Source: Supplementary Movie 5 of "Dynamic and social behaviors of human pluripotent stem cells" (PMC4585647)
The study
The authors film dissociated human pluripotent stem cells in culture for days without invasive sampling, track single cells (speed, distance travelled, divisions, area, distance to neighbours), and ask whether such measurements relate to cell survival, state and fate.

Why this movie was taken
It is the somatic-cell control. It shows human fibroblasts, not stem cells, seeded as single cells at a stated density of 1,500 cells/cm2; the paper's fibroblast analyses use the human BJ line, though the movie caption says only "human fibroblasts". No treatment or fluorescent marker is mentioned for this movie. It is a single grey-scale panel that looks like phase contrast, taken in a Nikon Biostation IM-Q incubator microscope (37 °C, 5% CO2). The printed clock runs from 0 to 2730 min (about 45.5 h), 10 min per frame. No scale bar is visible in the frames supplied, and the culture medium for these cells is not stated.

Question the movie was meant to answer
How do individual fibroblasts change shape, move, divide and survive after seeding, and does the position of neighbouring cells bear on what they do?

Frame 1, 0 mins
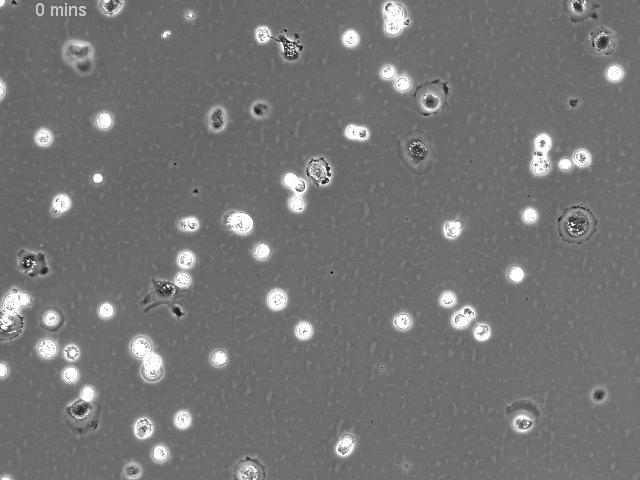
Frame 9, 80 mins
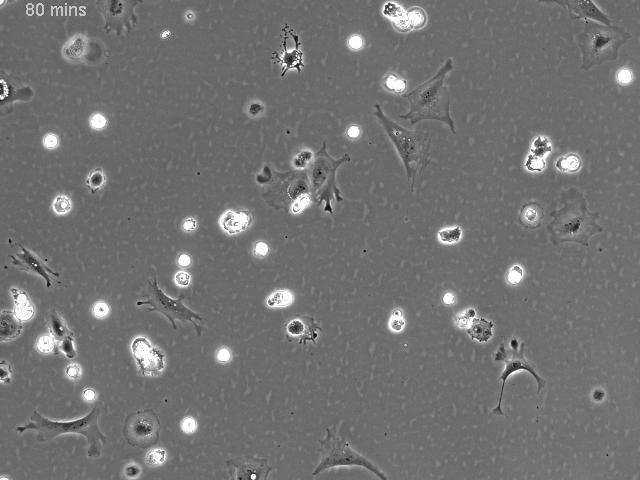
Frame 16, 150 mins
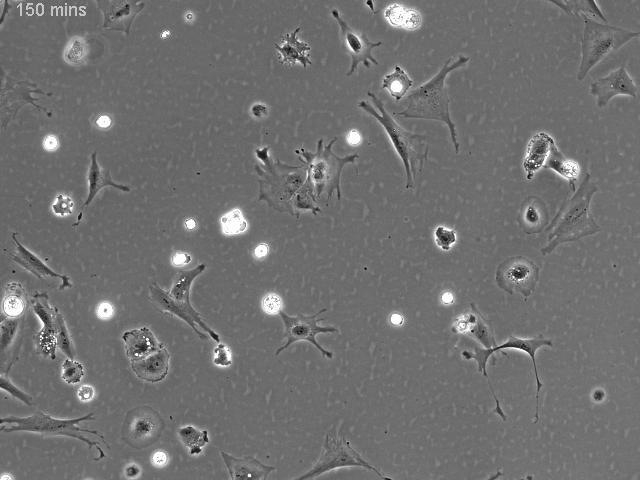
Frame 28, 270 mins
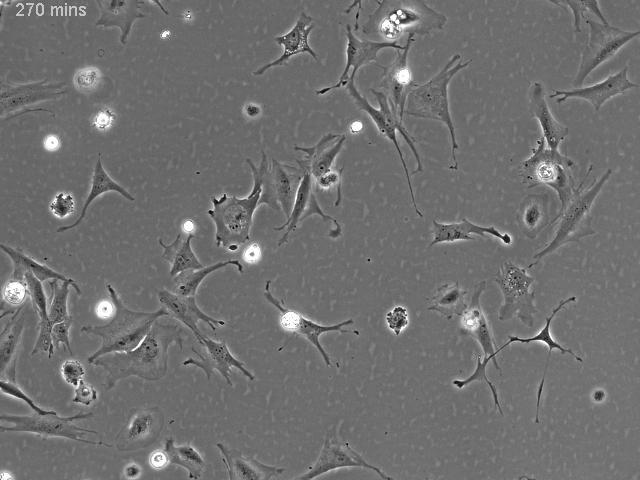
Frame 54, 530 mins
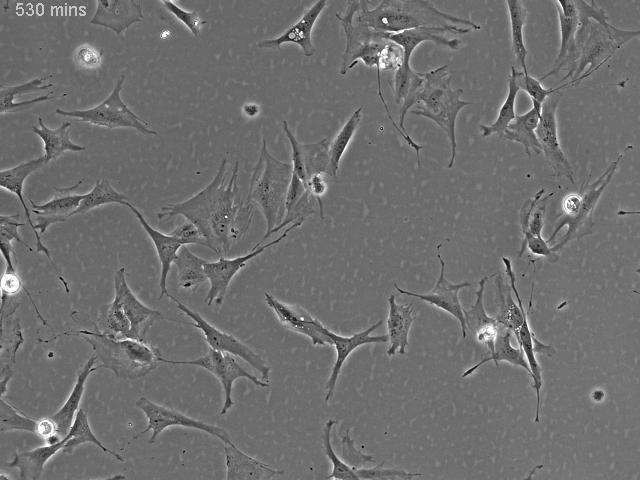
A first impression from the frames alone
The filmed field looks far denser than 1,500 cells/cm2, so neighbour effects are being read in a crowded patch. Several dozen bodies are in view at 0 min, many touching or a few diameters apart. There is no scale bar, but if the round cells have a typical suspended-fibroblast diameter (assumed 15-20 um), the field is well under 1 mm across. At the stated density it should hold only a handful of cells, so local density may be roughly ten times nominal. Uneven settling, choice of field or a different seeding density could explain this. It matters because few cells here are truly isolated, so the movie may be a poor control for sparse single cells.

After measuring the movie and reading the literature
"Sparse" fibroblast control field is actually crowded
The one fibroblast control movie, labelled as a very sparse culture, starts with about 73 cells in view, against 8 in a stem-cell movie with the same label and probably 5 to 12 expected, so its printed density does not describe the crowding the filmed cells met.

What could not be tested comes first: no pixel size or field area is published, the other fields of this dish are not available, and the cause is open. The claim concerns one fibroblast field.

The first reader noticed that a movie captioned as fibroblasts at 1,500 cells/cm2 looks full. It is. I marked 73 cell-like bodies in the first frame. They are not chiefly debris: by 390 minutes I count about 55 spread fibroblasts and some ten rounded bodies. Without any scale, that is far more than the 8 cell-sized bodies of movie 3a under the same caption density, and 2.4-2.9 times the 25-30 cells per low-density field stated in the supplement.

The size of the excess depends on scale. Rounded bodies are about 16 pixels wide; 800 cells per field at 150,000/cm2 implies 1.32 um per pixel; early tracking gives 2.7 pixels per 10 minutes against about 2.75 um plotted. These suggest 1.0-1.3 um per pixel and a nine- to sixteen-fold excess, six-fold at 1.6. Two results point the other way: the 25-30 count implies about 2.4 um per pixel, and later tracking, 1.5 pixels per 10 minutes against 7.8 um plotted, implies about 5. Both require implausibly wide round fibroblasts, about 40 and 86 um, so I discount them without being able to exclude the first.

Crowding reaches individual cells. Of 73, 22 are effectively touching and only 11 have no neighbour within 60 pixels. Spacing is near random, so this is a dense field, not a clump.

Of three low-density stem-cell movies opened, two (4a and 11) also look overfull and one (3a) does not. The supplement's middle-density panel holds far fewer cells than the movie it cites, and its high and low counts differ about 30-fold for a stated 100-fold. The labels cannot all describe the filmed fields.

Uneven settling with choice of populated fields is well documented in general; a seeding, dish-area or caption error would also do. Neither was tested.

The consequence is narrower than the reader proposed. This movie is not a sparse control and does not match movie 3a. Whether it is mismatched to the stem-cell fields actually analysed is unknown, because some of those are crowded too. The heat map scores fibroblasts high for neighbour number, but also for neighbour distance. Two rose plots look nearly the same by eye; untested, a question for the authors.

Overall: a checkable caution about this paper and an instance of a familiar gap between nominal and local density (PMC6237340), not new biology.

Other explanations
1. The field covers 3-4 mm2 or more and the label is right. For: frames 40-52 speed against Fig 2d gives about 5 um/px. Against: round fibroblasts of 56 um or more; conflict with S1 and first-100-min speed; 3a has 8 cells under the same label. About 0.03.
2. Intermediate field (1.7-2.0 mm2, from S1's 25-30 cells): excess only 2.4-2.9 fold. Against: 38-42 um round cells and S1's own 800-cell count. About 0.08.
3. Debris or dead bodies. Against: about 55 spread cells by 390 min. About 0.02.
4. Divisions before filming. Against: 6-16 fold needs 3-4 doublings, yet most cells are round and newly plated. About 0.01.
If the excess is real, causes: uneven settling or field choice among 48 fields (local unevenness established, PMC6237340; quadrants here 9-28) 0.4; wrong seeding number, caption, or dish area versus imaging-chamber area 0.5 (my inference, untestable here).

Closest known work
Nearest: PMC6237340 (opened): standard seeding gives large local departures from target density, affecting hESC differentiation. Same: nominal is not local density. Differs: whole-well measurements, not this study. Left as new: only that this movie and several labels of this paper show the gap.
PMC7983807 (opened): cells gather near the dish wall after pipetting; homogenising raises proliferation. Same principle; no neighbour analysis.
PMC4110749 (opened): hESC time-lapse treating 10,600/cm2 as high and separating isolated from contacting cells; by that standard this field is probably high density. Differs: stem cells.
PMC6814789 and PMC5428844 (search results only, a check, not opened): hESC density and motility.
No comment on this paper's densities found in five searches of open titles and abstracts.

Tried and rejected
Automatic counting of movie 1 failed (214 peaks, clear undercount); three 120x120 px crops suggest about 500-650 cells per field by eye, fewer than the stated 800, giving 1.05-1.2 um/px at 150,000/cm2. Automatic counts for movies 2, 4a and 11 double-mark cells and include debris: rough only. Automatic count for movie 3a (30) was mostly small particles; hand count used (8). Speed at frames 40-52 not used for scale because the tracker holds processes rather than cell bodies, but it points against my scale and is reported. Debris and clustering explanations rejected.

